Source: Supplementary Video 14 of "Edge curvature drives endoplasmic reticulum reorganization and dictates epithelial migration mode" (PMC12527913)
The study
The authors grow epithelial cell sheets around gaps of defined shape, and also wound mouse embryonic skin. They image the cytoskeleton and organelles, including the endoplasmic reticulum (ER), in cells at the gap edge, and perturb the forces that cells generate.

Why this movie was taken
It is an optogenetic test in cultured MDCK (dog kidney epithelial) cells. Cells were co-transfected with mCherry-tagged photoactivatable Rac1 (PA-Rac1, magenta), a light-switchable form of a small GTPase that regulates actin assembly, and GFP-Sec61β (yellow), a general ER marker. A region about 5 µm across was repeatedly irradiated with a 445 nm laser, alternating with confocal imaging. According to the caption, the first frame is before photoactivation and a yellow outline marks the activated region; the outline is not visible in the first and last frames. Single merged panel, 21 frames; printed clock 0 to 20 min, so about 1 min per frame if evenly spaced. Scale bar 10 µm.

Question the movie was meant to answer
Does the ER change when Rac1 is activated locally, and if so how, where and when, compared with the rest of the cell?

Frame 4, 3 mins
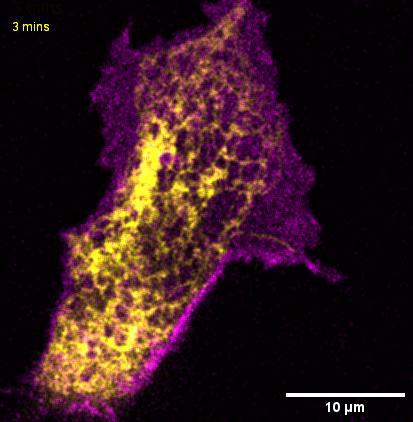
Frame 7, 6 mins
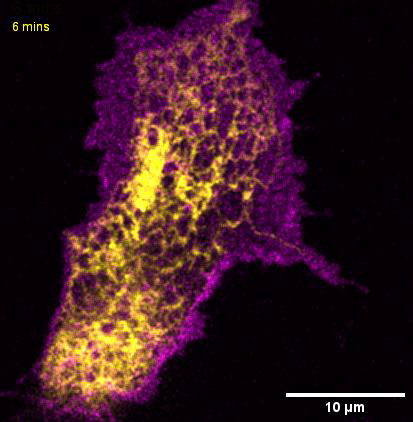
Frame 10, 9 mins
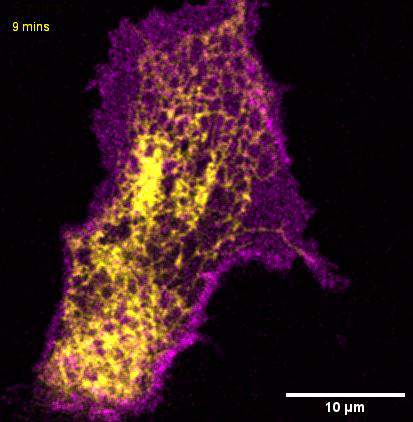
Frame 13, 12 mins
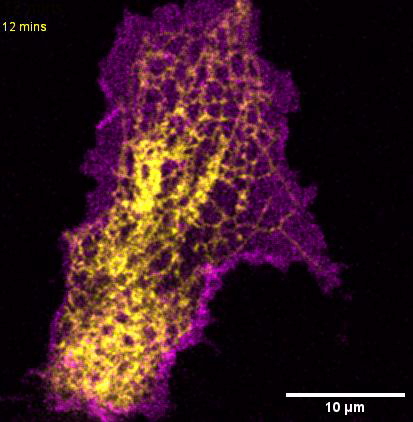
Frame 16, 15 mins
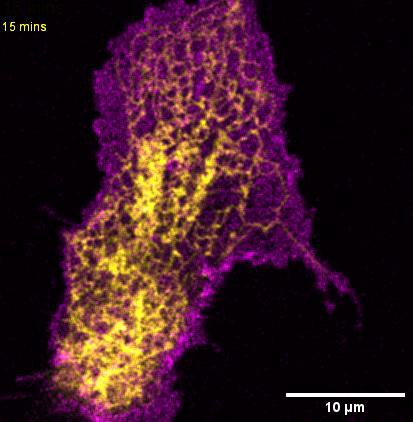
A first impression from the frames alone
Dense ER opens at the Rac1 target and stays open, although the edge makes no lamellipodium. The frames show packed ER behind the lit corner giving way to separate tubules and gaps from about 3 min, clear by 5-6 min. Earlier measurements put its signal at about 73% of the start at 6 min and just under 80% at 20 min, while typical unlit regions kept or gained ER. The corner barely moves, so large edge advance is not needed. It is known that Rac1 drives branched actin and can also affect microtubules. It is inference that local actin or microtubule change loosens the ER directly, rather than ER following protrusion. One pre-activation frame leaves drift and laser bleaching open.

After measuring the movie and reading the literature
ER opens at Rac1 spot with little protrusion
In the one cell filmed, the densely packed ER at the corner where Rac1 was switched on thinned into a looser mesh within about 4 to 6 minutes while the cell edge there had moved at most about 0.25 µm; the paper already reports the opening, but not how little the edge moved.

This rests on one activated spot in one cell, with one frame before activation. The tests that would assign cause, light-insensitive PA-Rac1, a longer pre-activation record, and actin or microtubules imaged in the same cell, could not be run.

The opening itself is real. In the drawn circle, ER signal fell to 0.83 by 4 min, 0.76 by 6 min and 0.68 by 8 min, then stayed near 0.70-0.82, while the rest of the cell kept its ER. It was not smooth: at 3 min the signal was back at 0.93, so the clear onset is 4-5 min. Gaps between strands increased, and dimming frame 1 by the same amount makes no gaps. mCherry did not fall, so the cell did not thin. At 5-7 min, 0 of 362 overlapping unlit positions lost as much.

Specificity weakens later. By 16-20 min the unlit, retracting lower-left flank had lost more (0.35-0.67), 26 of 483 unlit dense patches opened over 4-6 min, and 1-4% of windows in two movies without PA-Rac1 did so. The deepest loss lay on the rim of the circle, not its centre.

'No lamellipodium' needs qualifying. The left side of the corner never advanced. The upper-left side moved at most 0.24 µm in 7 min, then 0.3-0.9 µm as a narrow rim. The ER-free rim widened from 0.70 to 1.24 µm by 3 min, but that depends on one threshold and is not main evidence. Of 18 unlit strips that advanced early, 16 kept their ER and 2 lost a third; all 7 that began dense kept it. Later, two strips on the advancing upper-left flank lost ER too, which favours the paper's view. In Video 13 microtubules loosened together with edge advance.

The source paper owns the main finding: text, Fig. 3f (this same cell) and Fig. 3g (nine activated regions) report it and attribute it to protrusive force. In the passages read it gives no edge displacement. The figure's red circle sits about 3 µm from the movie's outline by eye, and ER changes less there.

I think a local effect of the activation light, probably through Rac1, opened the ER before any large edge advance (about 50%). Rac1 as cause and actin or microtubules as link are inference. What remains new is small: in this one cell, opening needed little edge movement. The next step is many cells, with light-insensitive controls and ER and edge tracked from 10 min before activation.

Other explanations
(1) Spontaneous turnover, or a left-flank shift that includes the lit corner: about 22%. For: unlit lower-left flank loses 0.35-0.67 by 16-20 min; 26 of 483 unlit dense patches open; 1-4% of windows in cells without PA-Rac1. Against: the early loss is at the lit corner only (0 of 362), and Fig. 3g repeats it across regions.
(2) ER reshaped by protrusion or protrusive force, as the paper says: about 18%. For: a rim of 0.6-0.9 µm does grow on the upper-left side; the unlit upper-left flank, which advanced, also lost ER late (0.69 and 0.74 in strips at y 110 and 170); 2 of 18 advancing strips lost ER early; force need not give displacement. Against: opening came before more than about 0.25 µm of advance, and 7 of 7 dense advancing strips kept ER early.
(3) Direct effect of 445 nm light on ER: about 8%. No light-insensitive control in the passages read. Against: no beading or vesiculation seen.
(4) Bleaching, drift, focus or display: about 2%. Mask drift 2 px or less; simulation fails to make gaps. Bleaching may still contribute to the intensity drop and to the rim width.

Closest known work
Nearest: PMC12527913 (source, opened): same cell, same opening, quantified in 9 activated regions, attributed to protrusive force. Left as new: only that in this 1 cell the opening came with at most about 0.25 µm of edge movement in the first 7 min.
PMC11236710 (opened in passages): tubular, RTN4-rich ER at the front and flat ER at the back of migrating RPE-1 cells, microtubule-regulated. Same: ER shape tied to the cell front. Differs: its optogenetics tethers ER to the plasma membrane; no Rac1 activation in the passages read.
Abstract openings only: PMC3404095 (Rac1 and leading-edge microtubule growth); PMC4029798 and PMC8042924 (PA-Rac1 gives lamellipodia or ruffles); PMC5868805 (Rac1-FMNL2 effect independent of protrusions). None of these openings mentions ER.

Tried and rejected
Bleaching by scaling frame 1: makes no gaps. Drift 2 px or less, and no mCherry loss. First perimeter correlation dropped: it followed only 8 points on the right flank, and gave ER rising with advance early (rho 0.88) and the reverse late (rho -0.65, p 0.08). Flank strips measure horizontal advance, which overstates slanted edges; the strip at y 270-290 on the right is distorted by the spike. Right-flank advance in a check is capped near 0.5 µm by the scan range. Videos 6 and 7 are saturated in the cell centre and the cells move. The tubule proxy is a threshold, not the paper's classifier. Rim width depends on one fixed threshold; I no longer use it as main evidence that ER moved inward first. The small-patch and window tests overlap heavily and are descriptive. In the circle, windows starting at frames 7 and 9 show no further loss (1.04, 1.14), so the opening is a single early event.

